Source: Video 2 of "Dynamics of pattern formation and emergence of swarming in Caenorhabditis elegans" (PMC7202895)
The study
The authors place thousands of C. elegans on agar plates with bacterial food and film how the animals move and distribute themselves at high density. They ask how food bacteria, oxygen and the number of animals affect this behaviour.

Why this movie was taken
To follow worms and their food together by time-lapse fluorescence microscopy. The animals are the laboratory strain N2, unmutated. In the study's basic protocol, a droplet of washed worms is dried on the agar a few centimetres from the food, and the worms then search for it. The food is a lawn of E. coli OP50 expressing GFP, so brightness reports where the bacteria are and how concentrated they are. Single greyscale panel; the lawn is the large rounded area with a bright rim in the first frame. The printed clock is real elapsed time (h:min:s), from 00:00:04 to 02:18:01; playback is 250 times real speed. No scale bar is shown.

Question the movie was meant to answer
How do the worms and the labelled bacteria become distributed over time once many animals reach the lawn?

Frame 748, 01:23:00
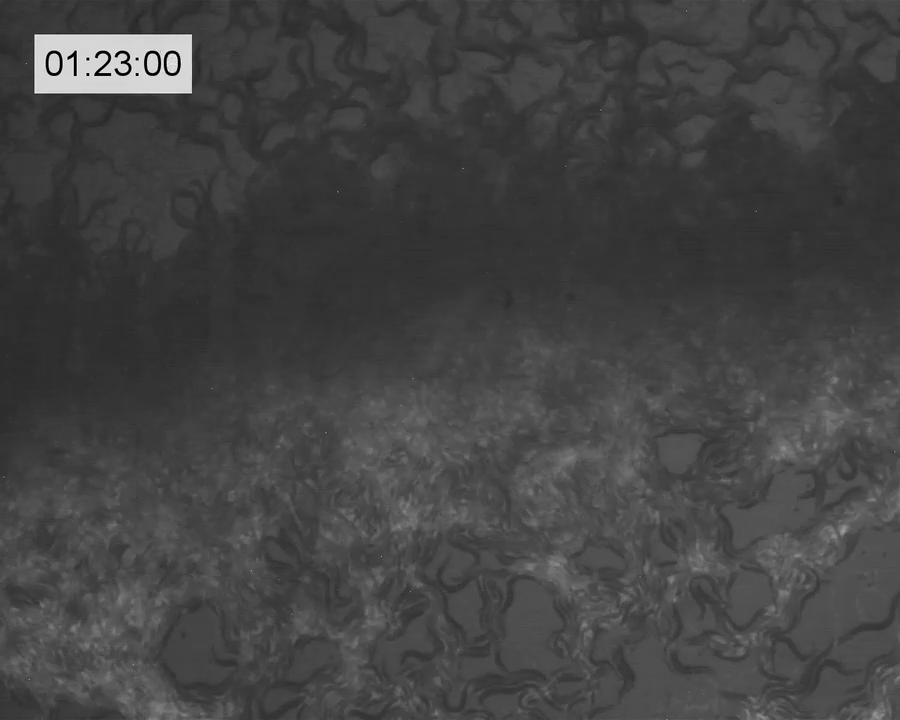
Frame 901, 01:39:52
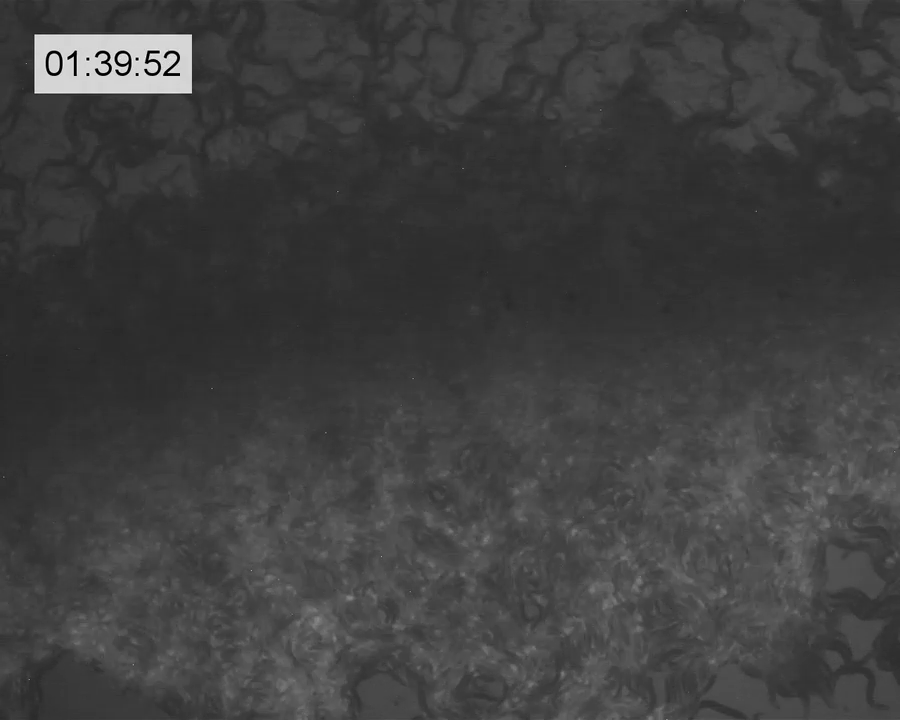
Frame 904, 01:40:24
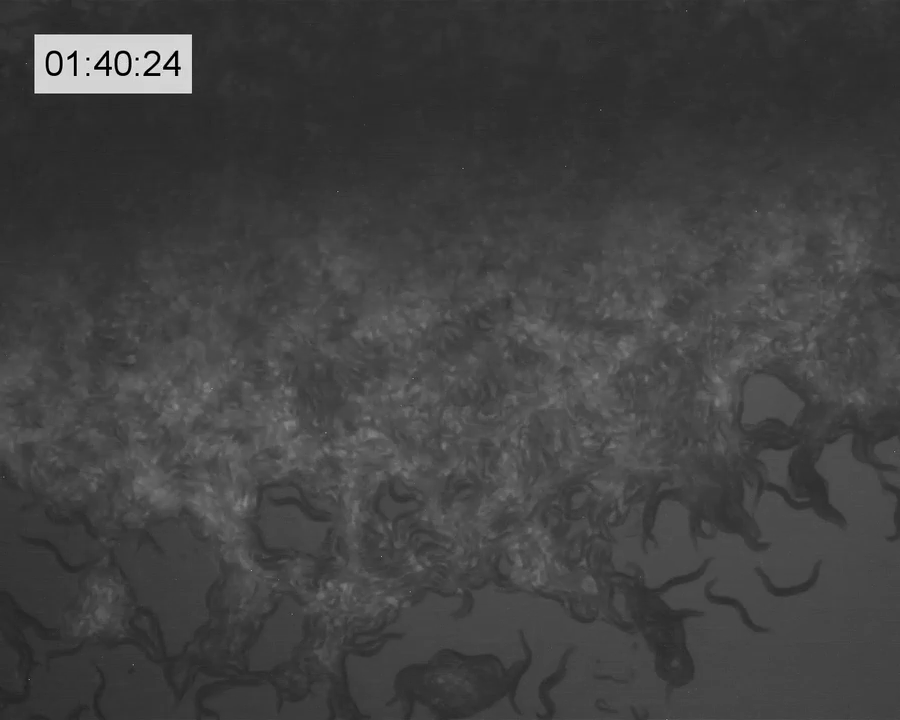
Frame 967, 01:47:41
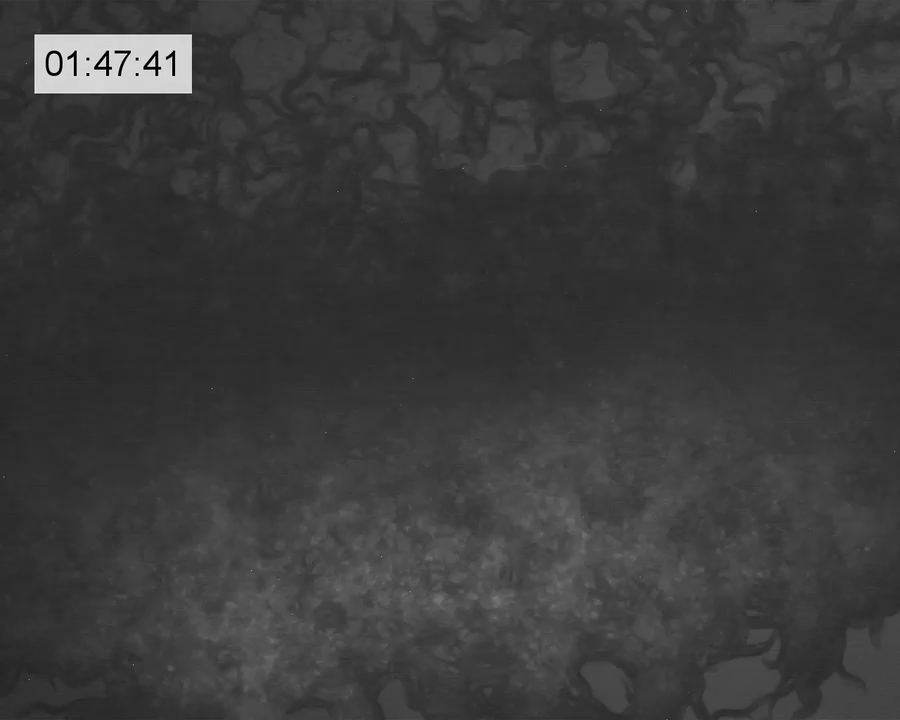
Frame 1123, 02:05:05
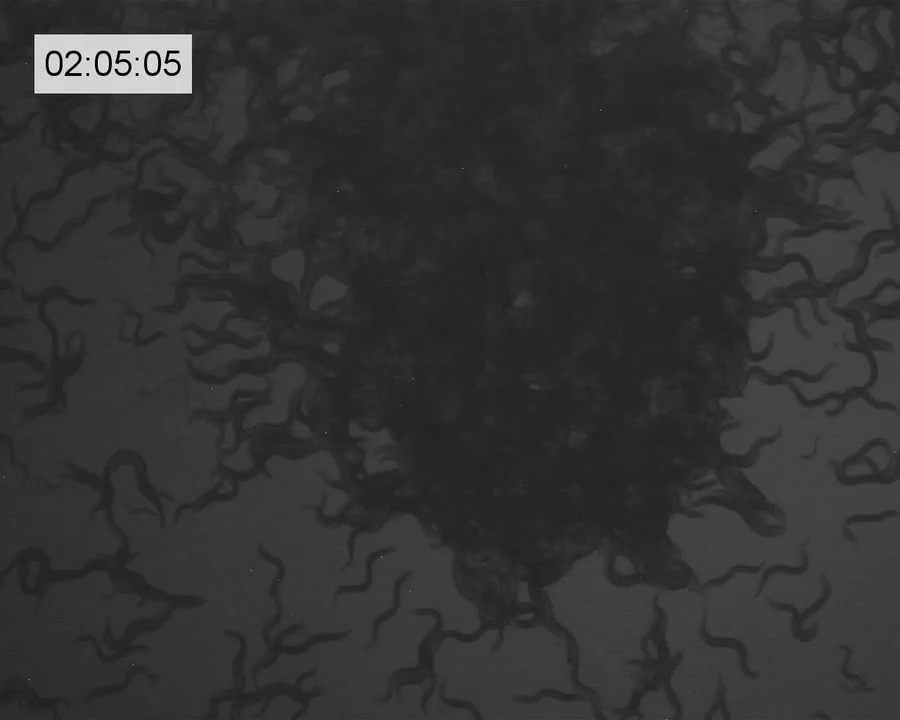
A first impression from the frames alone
Worms carry live-labelled food beyond where it lay, so the swarm travels with its prey. Frames: agar ahead shows almost no GFP at 01:40:24, yet GFP-rich worms cover part of it by 01:47:41. Small loops stay in place while shrinking, so this is not only plate movement. Established: bacteria cannot grow this much in seven minutes. Inference: shared liquid and crawling bodies drag the bacteria. A swarm could therefore prolong its own cohesion and spread bacteria. Whether the carried bacteria survive is unknown.

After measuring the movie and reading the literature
Swarming worms spread some food slightly forward
In one movie, as a worm swarm closed up and crept forward, fluorescent bacteria held among the worms spread about one worm length onto ground that had looked bare minutes earlier, but the food was fading fast and it is unknown whether that ground lay outside the original lawn.

The decisive test came out empty: this movie never shows the far border of the lawn, so it cannot tell whether GFP bacteria seen at frames 904-992 went beyond where food originally lay. A fitted circle and the surviving GFP network disagree, and Methods describe an elongated lawn. Tracing one patch of bacteria, locating them in liquid or gut, and testing survival are also impossible here.

What is seen is a modest, uneven forward spread, in one event in one N2 GFP movie. No stage jump occurs in the window, though a debris check is good only for its first part. Ahead of the bright body of frame 904, bright GFP increased in 6 of 10 bands, fell in 3 and stayed at zero in 1; the median signal rose about threefold, with large swings between frames. The half-maximum edge moved 63-91 px in 3 of 3 bands, about one worm length, while total signal fell steeply. Mean brightness ahead did not rise, because dark worms arrived too. Islets already present supplied between about one seventh and one third of the later signal.

The likely cause is that bacteria concentrated in shared liquid spread or are gathered as worms close over grazed gaps. Capillarity, diffusion and hydrodynamic interactions are the paper's own account of accumulation, and hole closure is plotted. The carrier is inferred, not seen.

'The swarm travels with its prey' is too strong. GFP nearly vanishes by frames 1027-1063. In the npr-1 swarm, fingers merge across gaps, but only 1 of 3 front bands advances. A single worm gathers bacteria and leaves them in its track.

Much of the surrounding picture is in the source paper. Figure 1-supplement 3a shows bacteria leaving the lawn into aggregates; the same is visible as plumes outside the rim early in this movie, though bright area there is hardly above glow. Figure 4f shows a GFP-fronted swarm on largely bare ground. Figure 4-supplement 2 plots the swarm moving for nearly an hour past the 'End of the lawn', which matches Video 1, where overlap with the lawn outline falls from 0.78 to 0.01. I had first taken that as a conflict with the paper; it is not new. The nearest other paper opened, PMC6522220, treats food as locally depleted.

What remains as new is small: one measured forward spread of about one worm length. A food pool that sustains a swarm off the lawn stays possible but untested.

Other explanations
1. Food islets on already grazed lawn swept together: 45% as a large contributor. For: islets at 904, 1/3.4 to 1/7 of later signal; GFP network persists beyond the fitted circle at 748-901; Methods lawn is 0.5 x 1 cm. Against as sole source: visible islet signal is smaller than the later signal, though food just outside the field could enter.
2. Swallowed or surface-stuck bacteria: 15%. Not resolvable here.
3. Thicker fluorescent layer or scatter from the bright body: 15% contributor. Against glow alone: resolved bright texture on the newly covered ground. For caution: large frame-to-frame swings.
4. Stage movement, splice or display change: 5%. Against: no jump in the window. For caution: weak debris matches and dim frames.
5. Bacterial growth: under 1%; minutes are too short (established knowledge).

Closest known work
PMC7202895 (source, opened): bacteria redistributed out of the lawn into aggregates, bacteria-rich front, hole closure and swarm motion past the end of the lawn. Left as new: only the measured small forward spread of GFP onto cleared ground in a moving swarm, 1 event. PMC6522220 (opened at selected passages): nearest other work; npr-1 clusters sweep over food and disperse at full depletion; the passages treat food as locally depleted, not carried. PMC4136108 (search text only): tests how worms spread bacterial pathogens between or within populations; broad idea shared, different system. PMC12757804 (search text only): starved worms aggregate on a secreted material; no food carriage. Five searches were made, so absence from print is not established.

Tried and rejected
Agar brightness to tell grazed lawn from unseeded agar: levels overlap and drift. Extrapolating the lawn border: circle ends near y 1176, ellipse disagrees, and GFP network continues beyond the circle. Mosaic: registration at jumps 859-862 and 976-979 is ambiguous between methods, so no claim depends on it. Bright-pixel counts in single frames: too unstable, replaced by medians and band counts. Mean brightness ahead: no rise. Outside-rim area early on: not above glow baseline, only plume position is informative. First Video 1 segmentation failed and was rerun. I earlier said the off-lawn swarm conflicts with the paper; Figure 4-supp 2 shows that it is plotted there, so that is withdrawn.

